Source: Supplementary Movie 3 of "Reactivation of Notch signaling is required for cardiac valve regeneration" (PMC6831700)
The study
The authors destroy heart valve cells in zebrafish by making Gal4 driver lines express nitroreductase (NfsB-mCherry) in them and adding metronidazole (MTZ) to the water. They then wash the drug off, follow the valves and the blood flow through the heart, and examine the signalling involved.

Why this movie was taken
It is the untreated reference, described in the supplement as a wild-type larva at 12 days post fertilization (dpf), to compare with a 12 dpf larva given MTZ at 3 dpf. One figure legend instead cites Movies 3 and 4 for 4 dpf fish, so the age is slightly unsure. It is a single greyscale panel, apparently high-speed brightfield video of the live heart, with no fluorescent marker. For each heartbeat the authors count frames with forward, no and reverse flow at the atrioventricular canal. Frame rate, duration and scale are not stated; many frames in the file are duplicates.

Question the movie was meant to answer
How does blood move through the heart during each beat in an untreated larva, and how much of the beat is forward, absent or reverse flow?

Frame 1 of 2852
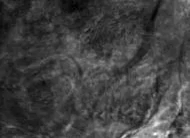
This is the beating heart of an untreated zebrafish larva, in which two chambers work in series. The thin-walled atrium fills from the sinus venosus and contracts first, pushing blood through the atrioventricular (AV) canal. The thicker, trabeculated ventricle then ejects it through the bulbus arteriosus to the gills. From other work, endocardial cells lining the AV canal are known to build leaflets that open during atrial contraction and are pressed shut when ventricular pressure rises, so most blood passes one way. Valve-forming endocardium also senses flow, which is why ablating it could disturb both pumping and later valve repair. This larva sets the baseline: how much of each beat is forward, absent or reverse flow when the valve cells have not been destroyed.

Here the heart is caught at one unknown instant of its cycle. Without a label, contrast comes from tissue refraction and absorption, including by haemoglobin. The coarse mottling in the large rounded region next to the bright body wall probably combines packed red cells with myocardial trabeculae, and the thin line around it is probably the chamber wall or pericardium. The chambers and leaflets cannot be assigned securely yet, and flow direction and contraction phase need successive frames.

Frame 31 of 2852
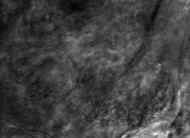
The heart is most likely in ventricular filling, which begins before the atrium empties. The large mottled chamber beside the body wall, probably the ventricle, covers about a third of its outward travel while the chamber across the dark cleft, probably the atrium, still holds dark, grainy content. Relaxing myocardium probably starts this widening. The atrium then pales within about 15 frames, as expected when it contracts and drives packed red cells through the AV canal, and a darker patch develops in the ventricle between the two chambers, possibly the arriving blood. The bright boundary on the atrium's ventricular side also shifts toward the atrium, nearly as far as the ventricle's outer wall moves outward, so the ventricle enlarges at both ends while the atrium shortens.

These opposite changes support forward flow, but they show it only indirectly, because neither red cell paths nor valve leaflets can be followed here. The rounded structure on the ventricle's other side, possibly the bulbus, keeps about the same content and extent, so little blood seems to leave the ventricle yet.

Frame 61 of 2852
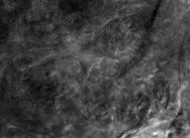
The heart has probably passed from the end of filling into ejection. The ventricle's outer wall turns inward at the start of the interval, and about ten frames later the rounded structure on its far side abruptly darkens and widens, as expected if the bulbus receives blood and stretches. The short lag probably reflects pressure building in the ventricle before outflow becomes strong. By the end the wall has covered about a third of its inward travel, and the ventricular mottling coarsens, probably as trabeculae and trapped red cells are pressed together.

The dark patch between the chambers fades as soon as the ventricle starts inward, which fits the end of forward inflow through the AV canal. The presumed atrium stays pale until about when the bulbus darkens, then regains dark, grainy content beneath a sharper outer wall while its bright ventricular-side boundary moves back toward the ventricle. Rising ventricular pressure should now hold the valve shut, so this new blood would come from the sinus venosus. Reverse flow through the canal could darken it too, and no leaflet or red cell stream is clear enough to exclude that. Because both smaller structures refill here, their identities as atrium and bulbus remain provisional.

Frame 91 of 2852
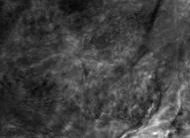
The ventricle carries ejection almost to its end, while the atrium probably goes on filling. The ventricle's outer wall draws away from the body wall at a steady pace and has covered nearly nine tenths of its inward travel by the end. Its mottled interior is squeezed into a narrower region, as expected when contracting myocardium pulls the trabeculae together and expels blood. The presumed bulbus stays dark and finely streaked for most of this contraction and starts to pale late. Its fine texture is renewed between successive views, as expected from fast-moving red cells, which fits its receiving the ejected blood.

Across the cleft, the atrium's grainy content spreads and its once-sharp outer wall blurs. The bright boundary on its ventricular side travels on toward the ventricle, enlarging the atrium as the ventricle shortens. This motion could draw venous blood in. In humans, descent of the AV annulus likewise stretches the atrium (PMC12241113). A small dark patch near the presumed AV canal becomes distinct again late on. It could be blood against a closed valve, slight backflow or the shifted end of the cleft, so this interval cannot be scored as no flow or reverse flow.

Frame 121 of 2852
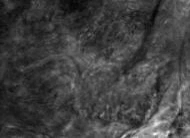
The heart has probably passed from late ejection through ventricular relaxation to the threshold of filling. The ventricle's outer wall finishes its inward travel, rests there for about ten frames and only begins to turn outward at the end, but its interior reorganises: the middle becomes finer and more even, while coarse mottling is left mainly along the far wall. That fits relaxing myocardium letting the lumen reopen and the trabeculae spread outward. A faint diagonal dark band crosses the ventricle midway. It runs on from the cleft while the ventricle is at its smallest, so it is more likely a fold continuing the cleft than blood entering through the AV canal.

The presumed atrium becomes more grainy and stays fully dark, so it has not yet emptied. The presumed bulbus loses its darkest content and its curved wall sharpens, consistent with blood draining toward the gills. The bulbus pales while the ventricle is still drawn in, so its blood is not filling the ventricle. This timing favours the labels atrium and bulbus as I have given them. No leaflet or reverse stream can be resolved.

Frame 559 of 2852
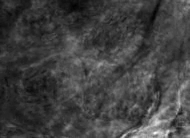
The heart keeps the same pumping pattern many beats later. The current frame shows mid-to-late ejection, against the start of filling in the previous frame, and it closely matches the state one beat before. The differences are therefore cardiac phase, not a lasting change in filling or contraction.

The beat's order strengthens the chamber assignments. The presumed atrium loses its grainy content and shrinks behind a sharp wall as the ventricle spreads toward the body wall and darkens near the AV canal. The ventricle then draws in while the presumed bulbus darkens, and the atrium regains its content. Blood moving from atrium to ventricle to bulbus explains this order well. Ventricular expansion takes about half as long as inward movement, probably because a relaxing chamber is then filled by a short atrial contraction.

The repeatable exchange suggests effective forward pumping, probably with competent valves. It cannot exclude slight backflow, because neither leaflets nor red cell paths at the canal are resolved.

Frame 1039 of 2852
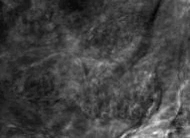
The heart shows no lasting change after many more beats. It is again in mid-ejection, perhaps slightly earlier than in the previous frame, and the ventricle and presumed atrium and bulbus have nearly the same extent and content. Such steady filling suggests that no significant blood volume is accumulating in either chamber.

The beat's timing is uneven. The atrium holds dark, grainy blood until late in its filling, then pales abruptly as the ventricle widens and its inner part near the presumed AV canal darkens. This supports a short burst of forward flow driven by atrial contraction. The bulbus then darkens, while the ventricle's withdrawal and the atrium's refilling take much longer.

The small patch I earlier considered possible backflow merges with the cleft between the chambers and recurs as the ventricle shortens, so it is more likely the cleft's shifting end. That weakens one hint of reverse flow, but canal flow still cannot be scored without resolvable red cells or leaflets.

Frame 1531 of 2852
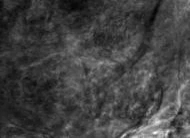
The heart keeps its pumping pattern with no lasting change. It is again in mid-to-late ejection, at almost the same point of the beat as in the previous frame: the ventricle is well drawn in, the presumed bulbus still holds dark content and the atrium has regained much of its grainy blood.

The beat has two filling steps. The ventricle's outer wall starts back toward the body wall while the atrium is still dark, covering about a third of its outward travel, and only afterwards does the atrium pale abruptly and the ventricle darken strongly near the AV canal. Ventricular relaxation thus probably begins the expansion, perhaps drawing in a little blood passively, before atrial contraction delivers the main burst. In adolescent and adult zebrafish, ventricular filling likewise occurs mainly during atrial contraction (PMC5278526).

The atrium stays small and pale for roughly ten frames after the ventricle starts inward, and grain returns only about when the bulbus darkens. Substantial backflow as the valve closes should refill the atrium in that gap, so a large early leak is unlikely. Later refilling overlaps ejection and could hide a smaller one, because no leaflet or red cell path is resolved.

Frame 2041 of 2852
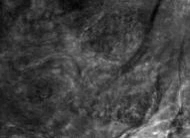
The heart keeps its pumping rhythm and chamber sizes, and it now sits later in the beat, with the ventricle relaxing and just starting to widen. The atrium is packed with grainy blood, the ventricle is still mostly drawn in from the body wall with a finer, more even middle, and the presumed bulbus has paled behind a sharply curved wall. The bulbus widens and stays dark through much of ejection, then narrows and pales before the next atrial emptying, although a darker core remains. This fits an elastic reservoir that expands with each ejected bolus and recoils, as known for the teleost bulbus (PMC4735684).

The atrium pales while a rounded dark area appears in the ventricle beside the presumed AV canal, and that area fades before and during bulbus darkening. Most of the paling takes only about a seventh of the beat, so the main forward burst is short. The ventricle's whole widening takes about a third, which is the likely upper limit for forward filling if passive inflow comes first. These estimates come from chamber contents and wall position, so they cannot divide the remainder between no flow and brief reverse flow.

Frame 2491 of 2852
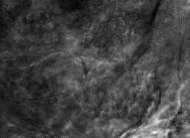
The heart again shows no lasting change. It is in mid-ejection, earlier in the beat than in the previous frame: the ventricle is drawn in with coarse mottling, the presumed bulbus keeps streaky dark content, and the atrium is only partly packed with grainy blood. Weaker atrial packing than at the previous frame is thus explained by phase, not a falling venous supply.

The atrium's grain begins to return soon after it empties, while the bulbus is darkening, then gathers until late ejection. It returns first in the atrium's outer and middle parts, while the strip beside the presumed AV canal stays pale. That pattern favours venous inflow over a jet from the ventricle, and the bulbus's strong darkening every beat points to effective forward output. Because refilling overlaps ejection, a small leak remains possible.

The atrium also shows a bright, wavy edge beside the canal. The edge jumps toward the atrium as the atrium empties and slides back toward the ventricle during ejection, always as one continuous boundary. It is therefore more likely atrial floor or canal wall carried by the contracting chambers than a free leaflet, though valve tissue cannot be excluded.

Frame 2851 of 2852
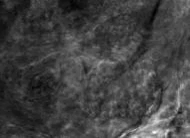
The heart ends the movie with its pumping cycle unchanged, in mid-ejection and very slightly earlier in the beat than in the previous frame. The ventricle's outer wall lies a little nearer the body wall, coarse trabecular mottling fills its interior, and the atrium is again partly packed with grainy blood. Such repeatability suggests steady pacing and venous return, with outflow matching inflow.

The last beat keeps the same order: the ventricle begins to widen, the packed atrium pales quickly as the ventricle darkens beside the presumed AV canal, and the bulbus darkens after the ventricle turns inward. The main atrial burst still occupies only about a seventh of the beat. The bulbus keeps a dark core even between ejections, so its darkness only loosely tracks output.

The bright edge beside the canal persists while the atrium refills and again slides toward the ventricle, so it is not simply a fold of an emptied wall. No leaflet or red cell path is resolved, so a large leak looks unlikely, but no flow cannot be separated from brief reverse flow.

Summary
The heart pumps in a repeating series: the atrium fills from the veins, contracts to fill the ventricle, and the ventricle ejects into the bulbus. Chamber identities are inferred from this order. During frames 1–31 the ventricle starts widening toward the body wall, then the atrium pales and the ventricle darkens near the presumed AV canal, consistent with forward filling. From about frame 31 the ventricle draws inward steadily, and some ten frames later the bulbus darkens and widens. During 31–91 the atrium regains grainy blood while its ventricular-side boundary is carried toward the ventricle. By 121 the ventricle has relaxed and the next filling is about to begin.

The movie holds about 24 beats, each lasting roughly 120 file frames. The ventricle widens over about 35–40 frames, draws in over about 70 and rests for about ten. Wall travel and the swings in chamber content are the same in the first and last beats, so filling and contraction show no lasting change. Venous return and output therefore seem balanced. In other work, AV leaflets make such pumping one-way; here their action is inferred. Real durations are unknown.

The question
The movie answers partly. Blood most likely moves atrium to ventricle to bulbus, with the main forward AV flow in a short burst driven by atrial contraction. Most atrial paling takes about a seventh of the beat. If early ventricular widening also draws blood in, forward flow could last up to about a third. These figures come from chamber contents and wall position, not from counting flow at the canal. The rest cannot be divided between no flow and reverse flow, because neither leaflets nor red cell paths are resolved.

The likeliest time for brief reverse flow is just after the ventricle turns inward and before the bulbus darkens. The atrium stays pale in that gap, so no large early leak is seen. Later atrial refilling overlaps ejection, but it starts away from the canal, and the bulbus darkens strongly every beat. A large leak is therefore unlikely and a small one possible. The study's own one-beat example from a 4 dpf wild-type (Movie 1), where red cells are visible, is labelled forward for about 32% of its file frames, reverse for 6% and null for 62%. The present heart could share that pattern, but it is older and its canal cannot be scored.

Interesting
1. The ventricle begins widening before the atrium pales, in all 22 complete beats measured. Relaxation, perhaps with passive inflow, precedes the atrial burst. I am quite sure of the order and unsure of inflow. Labelled red cells and a myocardial reporter, imaged at high speed, would test it; slowing atrial contraction should separate the phases.

2. A bright edge beside the presumed AV canal jumps toward the atrium as it empties and slides back toward the ventricle during ejection, nearly as far as the outer wall moves. The contracting ventricle may thus pull the atrium open and help it fill. I am quite sure of the motion, less so that the edge is atrial floor or canal wall and not leaflet. An endocardial reporter imaged with light-sheet microscopy would identify it; weakening ventricular contraction alone should slow atrial refilling if the pull matters.

3. The bulbus darkens and widens with each ejection, then narrows and pales, but keeps a dark core. It may store blood and smooth gill flow, as known for the teleost bulbus (PMC4735684), although overlying tissue could explain the core. I am fairly sure of the widening and unsure of storage. Measuring bulbus diameter and ventral aortic flow together, then altering wall elasticity, would test it.

